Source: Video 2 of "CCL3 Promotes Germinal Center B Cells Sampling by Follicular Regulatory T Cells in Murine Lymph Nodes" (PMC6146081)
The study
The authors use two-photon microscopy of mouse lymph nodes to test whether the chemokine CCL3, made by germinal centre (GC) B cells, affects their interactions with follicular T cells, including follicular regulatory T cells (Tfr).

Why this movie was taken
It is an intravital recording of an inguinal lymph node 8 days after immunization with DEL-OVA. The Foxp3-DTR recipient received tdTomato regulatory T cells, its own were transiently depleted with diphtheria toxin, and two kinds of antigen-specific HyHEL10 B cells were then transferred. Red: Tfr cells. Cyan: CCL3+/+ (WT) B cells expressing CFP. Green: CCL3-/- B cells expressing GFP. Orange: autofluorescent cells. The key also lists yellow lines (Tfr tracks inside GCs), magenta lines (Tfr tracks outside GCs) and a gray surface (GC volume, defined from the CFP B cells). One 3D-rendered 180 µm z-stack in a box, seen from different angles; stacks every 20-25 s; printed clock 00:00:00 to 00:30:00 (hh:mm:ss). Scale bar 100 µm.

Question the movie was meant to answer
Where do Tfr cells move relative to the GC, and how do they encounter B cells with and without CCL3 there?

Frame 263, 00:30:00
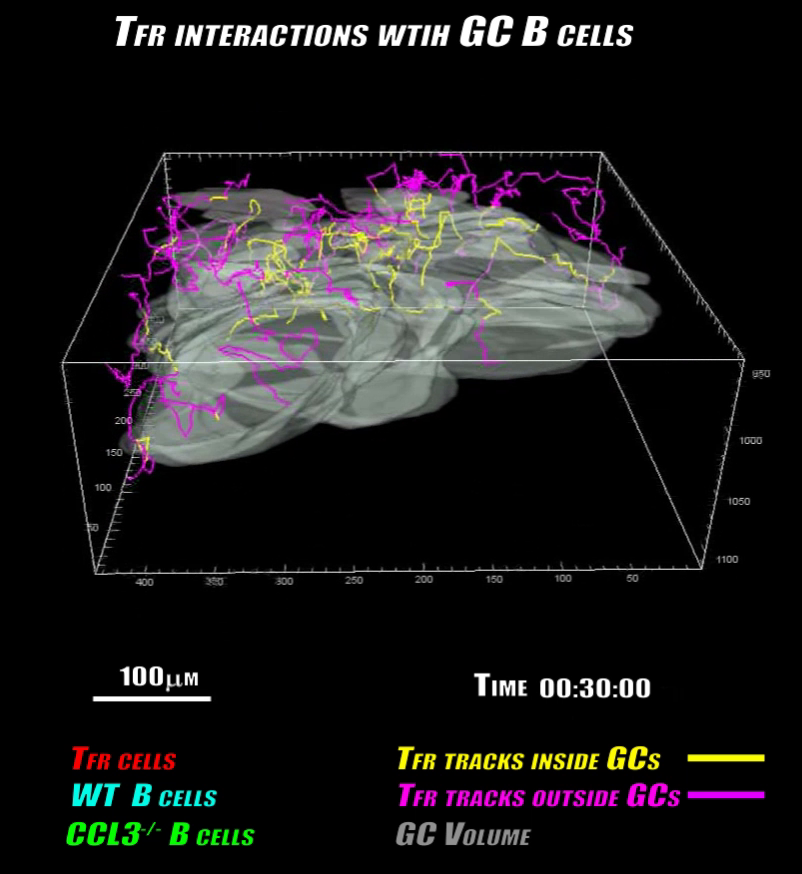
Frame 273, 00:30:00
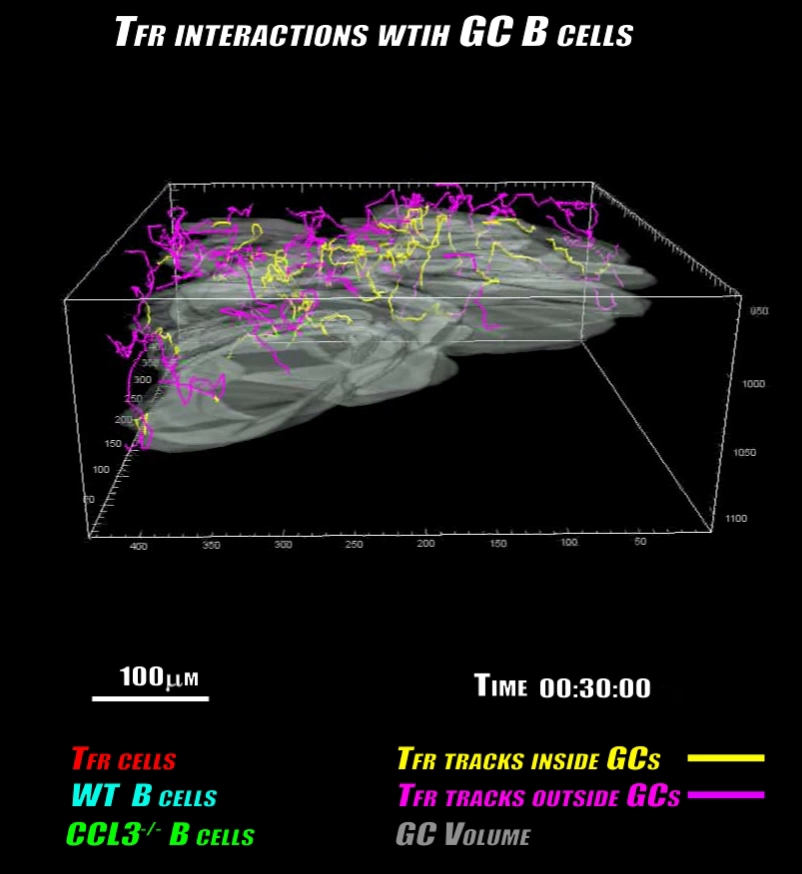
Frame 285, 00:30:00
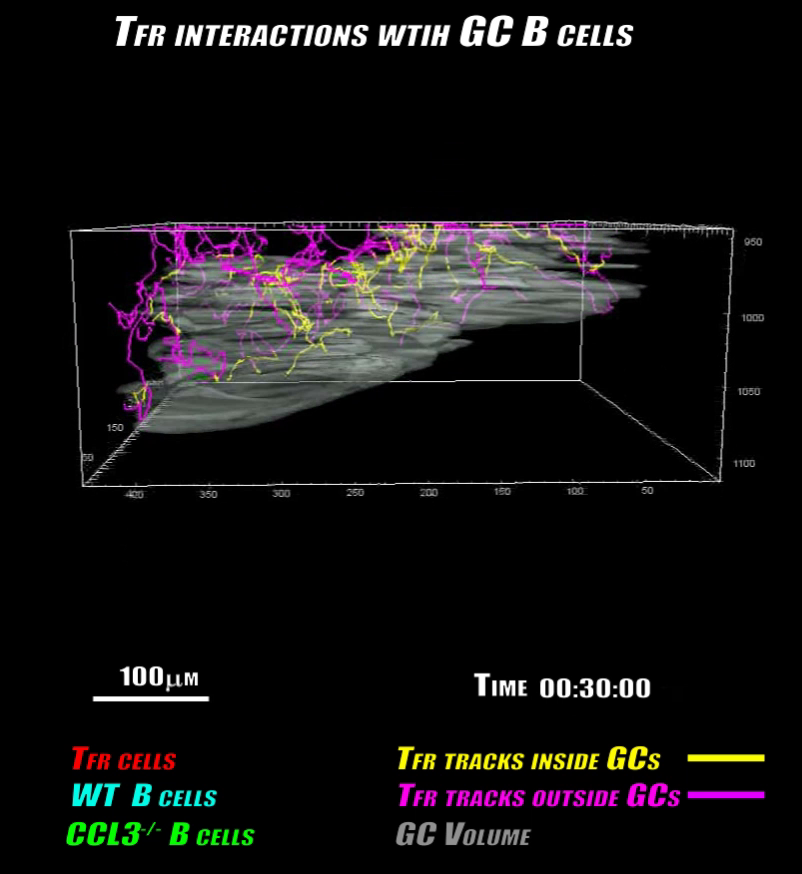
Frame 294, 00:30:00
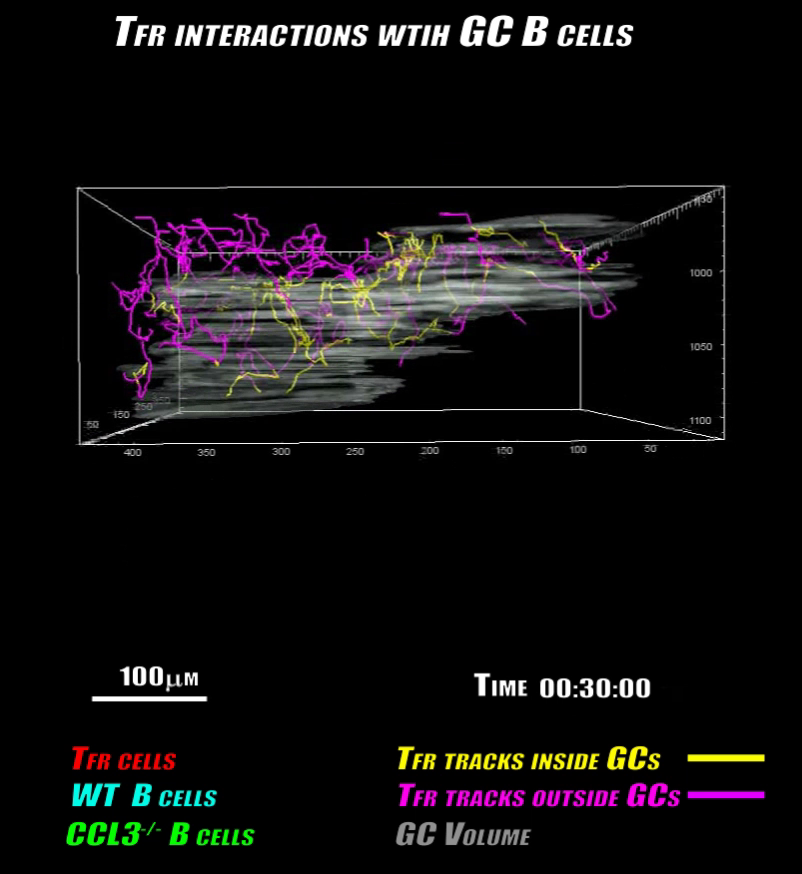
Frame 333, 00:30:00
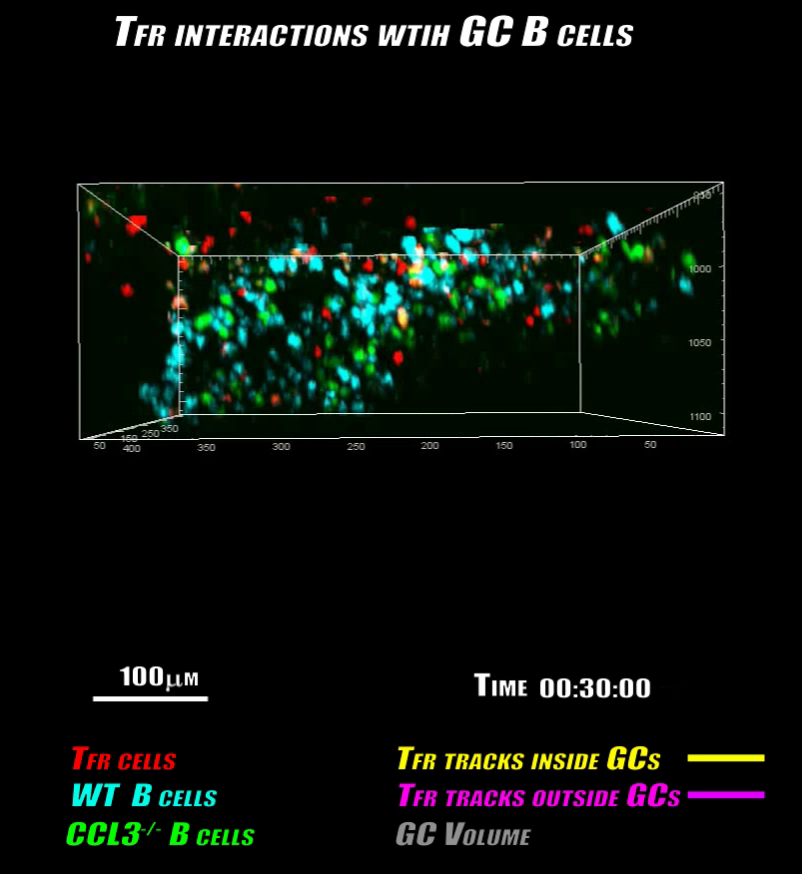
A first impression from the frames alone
Deep inside paths are bundled into a steep route instead of spread through the GC. Frames: on the thicker side, several inside paths start near the roof and run steeply down in the same narrow part of the GC before fanning out near the floor. Neighbouring GC at the same depth is nearly free of paths. Inference: Tfr cells may use a preferred entry or exit route, perhaps a strand of FDCs or stroma, or a chemokine-rich column. The lines show no direction, and axial blur can make paths look steeper.

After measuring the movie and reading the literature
Bundle of T-cell paths is real, off centre
Rebuilding the drawn tracks of one germinal centre in 3D shows that a tight bundle of regulatory T-cell paths is real and lies in the rear third, not the middle, but a test for hugging the edge failed and too few cells made it to call it a route.

The first reader saw 'inside' Tfr paths running steeply down one narrow part of the germinal centre in the side view and suggested a preferred route, perhaps along stroma. A side view hides one axis. The needed tests are: where the paths sit front to back, whether they are tighter than chance, how many cells made them, and whether anything guides them. The last two cannot be settled with this movie.

The movie tilts a static set of tracks from top to side. I fitted the camera to the drawn box (residuals at most about 2 px) and triangulated track pixels across 73 frames. Known box edges were recovered within a 3 µm grid step.

The yellow bundle survives: in this one GC, three strands lie within about 20 x 20 µm at z 1000-1012 and merge below, leaning about 35° from vertical. Part of the impression is overlay. A magenta strand over it lies more than 200 µm in front, and most other magenta in that window lies behind.

The bundle is also not central. All 9 of 9 deep yellow pieces lie in the rear third of the GC. From the front this looks like deep interior. I first read it as cells following the sloping rear wall, because the path shifts rearward with depth as the refocused outline does. The measurements do not carry that. Only 5 of 9 pieces are within 40 µm of the rear wall; 3 of the 4 bundle pieces are 66-70 µm away. Against shifted copies of themselves, 0 of 9 pieces are significantly close to an outline. Nearness to either wall gives p=0.20. Edge-following stays possible, not shown.

Clustering is strong against placement anywhere (p=0.0002) but borderline within the rear shell (p=0.07), and the pieces may come from very few cells. One red cell lingers for 39 frames over the projected bundle and others pass, at unknown depth. A few cells retracing one patch is therefore the simplest account.

The paper says most GC-proximal Tfr stay near the outer edge and few enter. Figures 4, 5 and 6 and the supplementary figures show no bundle. No other movie can test it, and Movie 1's peripheral bias held for 2 of 3 outlines.

Conclusion: a real local bundle in the rear third of one GC; route, cause and guide untested. Time-coded tracks with an FDC reporter would decide.

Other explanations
1. Following the GC edge (about 30%). For: the path shifts rearward with depth as the rear wall does, the paper reports Tfr mostly near the outer edge. Against: 4 of 9 pieces are 66-79 µm from the rear wall, 0 of 9 pieces are significantly close to an outline, either-wall p=0.20.
2. A physical guide: FDC or stromal strand, vessel, chemokine column (about 12%). For: strands converge within 20 µm. Against: not shown, one GC, cell number unknown. Untested.
3. Pure projection (under 5% for the yellow strands; true for the magenta ones). Yellow shares y within about 25 µm (IQR 299-324).
4. Axial blur or tracking error (about 5%; may add to any reading). z spacing is 2-3 µm. Against: consistent 35° lean over about 50 µm.
5. Uneven supply or detection of Tfr by side and depth: not excluded, and could by itself give the rear-third bias.

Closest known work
PMC6146081 (source, opened): nearest. Same: Tfr near and partly inside these GCs, mostly peripheral. New here: only the 3D position of one bundle. PMC6117393 (opened): review of Tfr in follicle, T-B border and GC; static positions. PMC8770984 (opened): NFATc1/αA and CXCR5 level set how deep Tfr enter; no shared path. PMC8222975 and PMC9981149, opened: nothing on shared routes in the passages found. PMC6988108: abstract only, CXCR5-independent GC access.

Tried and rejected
My first conclusion, that the bundle follows the rear wall, was weakened by a second test and is now a rival. Space carving with dilated masks ghosted and was replaced by ray triangulation. The percentile hull blurred in y and was replaced by contour refocusing. Matching raw red cells to strands failed, as the top view mixes depth and y. The refocused outlines depend on threshold, so neither wall measure is firm. Searches for guided follicular T-cell routes found none in openly licensed abstracts.

